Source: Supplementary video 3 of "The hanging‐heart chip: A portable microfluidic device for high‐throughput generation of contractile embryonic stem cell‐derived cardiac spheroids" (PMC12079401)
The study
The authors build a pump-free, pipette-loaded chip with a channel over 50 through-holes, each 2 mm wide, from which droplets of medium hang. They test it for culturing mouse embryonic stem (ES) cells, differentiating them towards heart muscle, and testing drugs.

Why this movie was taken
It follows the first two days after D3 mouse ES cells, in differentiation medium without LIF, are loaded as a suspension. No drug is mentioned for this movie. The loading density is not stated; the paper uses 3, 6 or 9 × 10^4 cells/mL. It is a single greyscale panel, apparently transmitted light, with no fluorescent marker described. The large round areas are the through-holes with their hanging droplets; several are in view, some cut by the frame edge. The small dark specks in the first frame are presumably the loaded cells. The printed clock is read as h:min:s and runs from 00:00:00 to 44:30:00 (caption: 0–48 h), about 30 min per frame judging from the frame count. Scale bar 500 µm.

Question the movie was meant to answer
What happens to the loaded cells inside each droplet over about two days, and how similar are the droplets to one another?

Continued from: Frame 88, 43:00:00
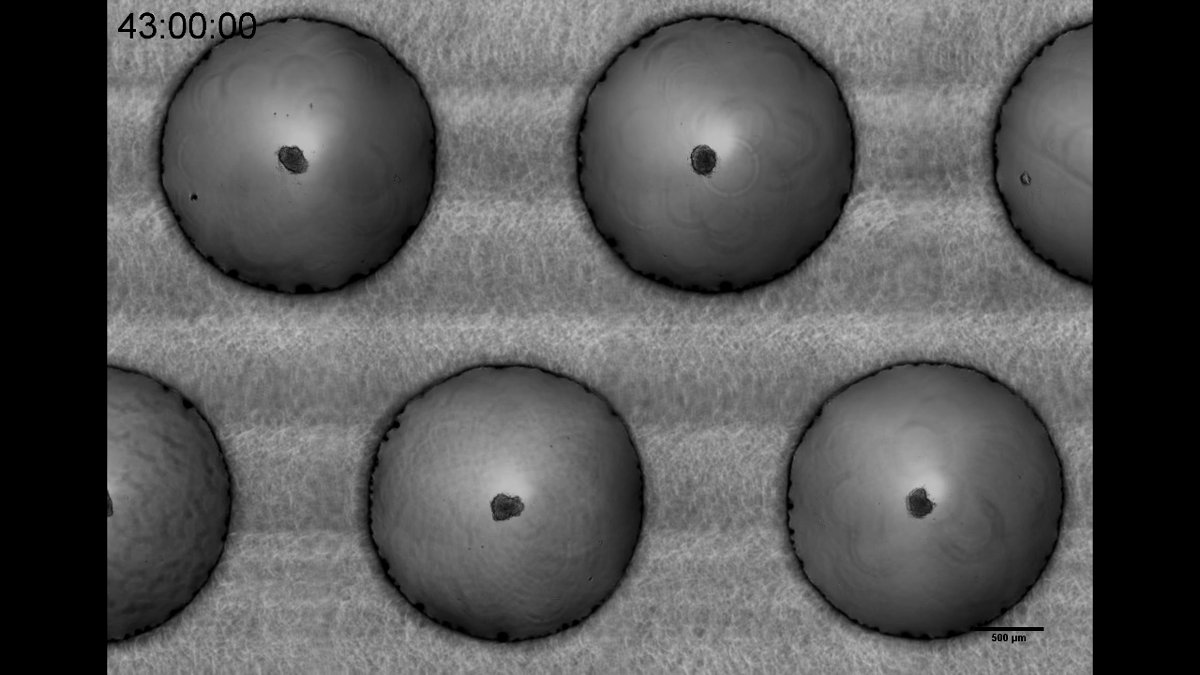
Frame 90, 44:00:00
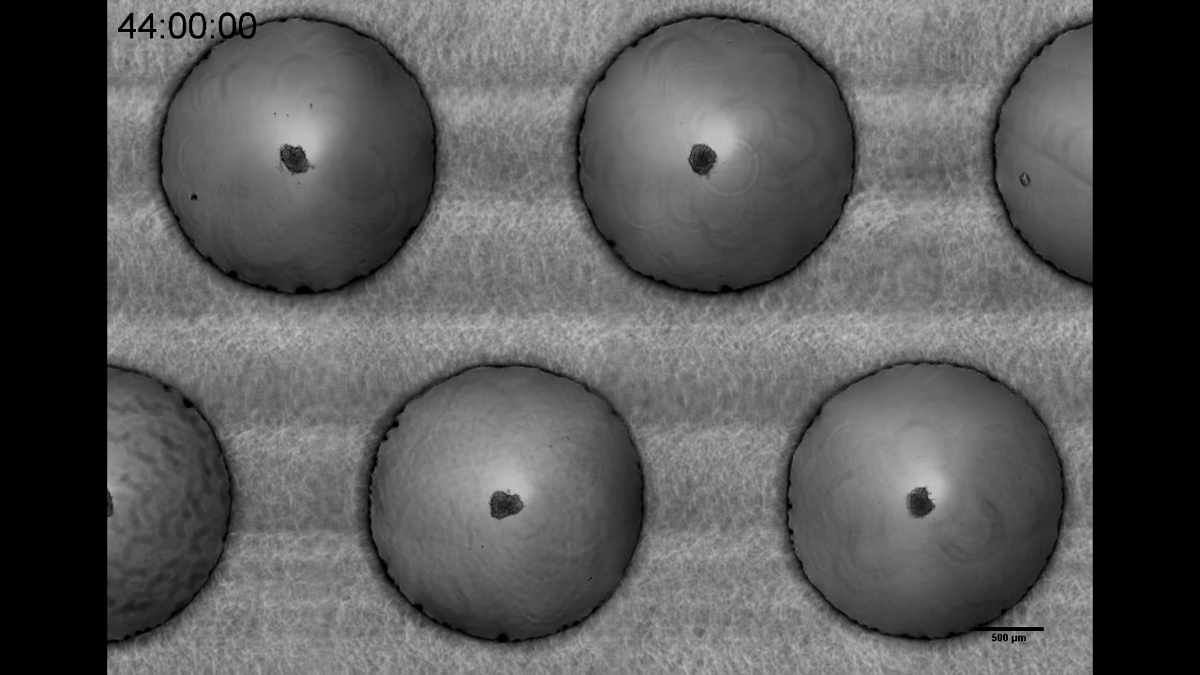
The aggregates have changed little over this hour and remain whole and central, about 0.2-0.25 mm across, with no clear new fusion or growth. Small turns explain most outline differences: the lower middle body keeps its sideways lobe, so that arm is still not fully absorbed, and the upper middle one looks more angular than it did at 43:00.

The dense upper middle core has a paler border and a grainy tuft that stays against its underside throughout. The border may simply be the thinner edge of a rounded mass, so it is not evidence of a differentiated outer layer. The upper left body shows more ragged grains at its lower edge by 44:00, and the lower right one keeps an uneven margin. These are probably loosely bound or shed cells, suggesting surface compaction is unfinished even though each visible droplet has essentially one main aggregate.

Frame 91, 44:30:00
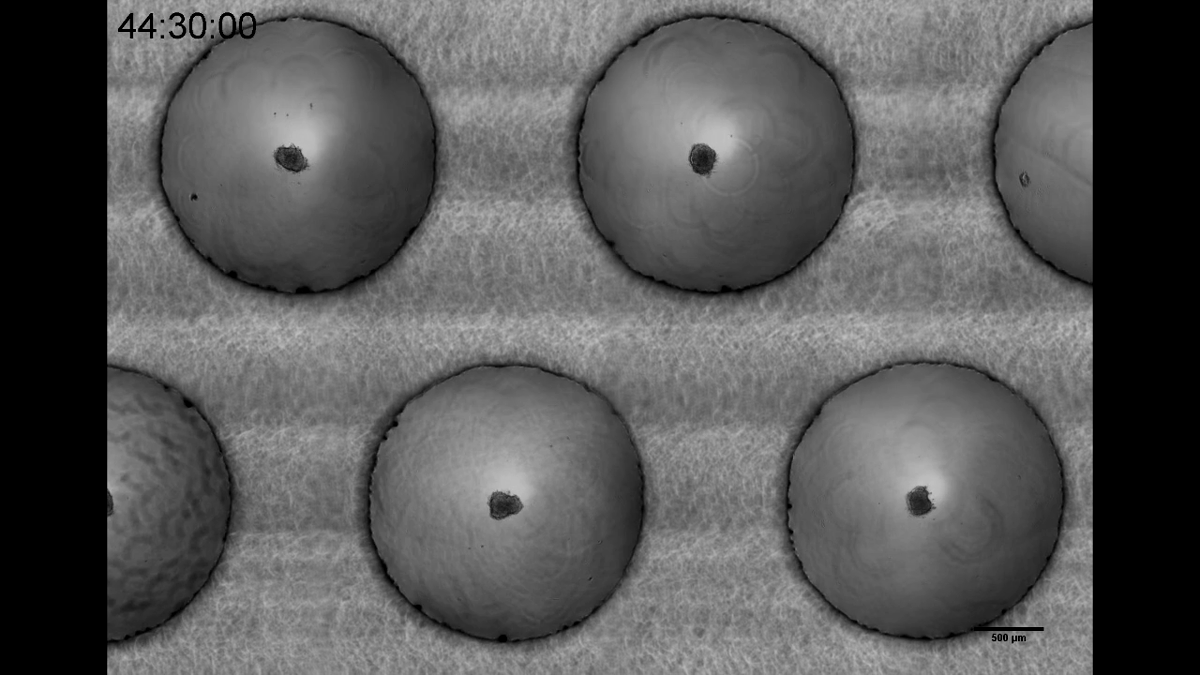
The aggregates end the movie as cohesive bodies, with no clear new fusion or growth in this last half hour. The upper left one drifts slightly and turns its long axis towards horizontal, while the specks near it stay put, so its new outline is mostly whole-body motion. The lower middle one keeps its sideways lobe and the lower right one its ragged edge, so rounding is unfinished.

Each of the four fully visible droplets has gathered its cells into essentially one central aggregate, about 0.2-0.25 mm across. They match well in timing and size, less well in shape. The cut-off upper droplet still holds its small stranded cluster away from the centre, so gathering was not complete everywhere.

Mouse ES doubling times vary with culture, from about 13 to 34 h (PMC4715829), which could widen a sphere by roughly 1.15- to 1.4-fold in the last 20 h. Widths have hardly changed, but the cores now pass only about a quarter of the background light, against half at 24:00. Growth or reshaping in depth could therefore be hidden from this view; the movie cannot separate them from cell loss or changed optical density, or show whether differentiation has begun.

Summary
Mouse ES cells in a hanging drop have no solid to grip, so gravity gathers them and their contacts do the rest. In the four fully visible droplets, dispersed cells reached the lowest point by about 2.5 h. From about 6:30 the loose patches broke into strands around open gaps, and most gaps closed by 8:00-9:30. Denser, cohesive bodies followed by 14 h, probably through E-cadherin and actomyosin tension, although loose cells still trailed from them at 11:00-12:00.

Slower rounding then dominated. Arms shortened, balled up and merged with the cores, as expected if tissue surface tension works against cells that must exchange neighbours. From 24 to 40 h the cores also darkened steadily at nearly constant width: the background light they passed fell from about half to 28%. By 36-40 h all four were compact bodies about 0.2-0.28 mm across. Their smooth edges then depended partly on softer focus, because sharper frames from 41:00 again show lobes and ragged margins. The aggregates stayed whole through three sudden changes of the drops at 17, 24 and 41 h, each followed by slow recovery. These were probably medium additions, since the paper's medium-exchange video shows similar darkening at the drop margins. Viability and differentiation cannot be seen.

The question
The movie answers this partly. Cells in each fully visible droplet went from dispersed (00:00) to essentially one central, cohesive aggregate (17:00), which became rounder and more opaque (26:30, 40:30). The four agreed well in gathering time and final width, but not in shape or rounding time: at 17:00 the upper left one was a cross, and at 26:30 the lower middle one still had a tail. At 44:30 the latter kept a lobe.

Gathering was not complete everywhere. In the cut-off upper droplet a few cells drifted outward early, packed into a small cluster and stayed about 0.75 mm from the drop's centre. Four full droplets, without depth, are too few to establish uniformity across 50, and the recording stops before 48 h.

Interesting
1. Gaps opened before compaction (6:30-8:00). Contacts may pull cells into a tense network that then collapses. I am fairly sure of the pattern, less of the cause. E-cadherin blockade or myosin inhibition, with faster imaging, would test it.

2. Early shape seemed to set rounding time: armed aggregates lagged by many hours, and necks filled before arms shortened. This resembles a viscous tissue relaxing, but four cases and passive turning limit confidence, and spheroid fusion does not always follow the liquid-drop model (PMC7387529). Fusing labelled aggregate pairs, with or without myosin inhibition, would measure it.

3. Constant width may hide growth. A 0.2 mm sphere would hold thousands of ES cells, whereas only about 340-410 specks per drop can be counted at loading. The aggregates were therefore probably flat, a few cells thick, until about 24 h, and the later darkening suggests that they then thickened. Other aggregates go from disc to sphere between 24 and 48 h (PMC6361217). In the paper's later recording, bodies at day 3 are opaque and about 0.3 mm wide. Undercounting, focus and altered light scattering make this tentative. Light-sheet volumes, nuclear counts, EdU and a death stain would separate reshaping, proliferation and cell loss, including whether the ragged fringe is dying.

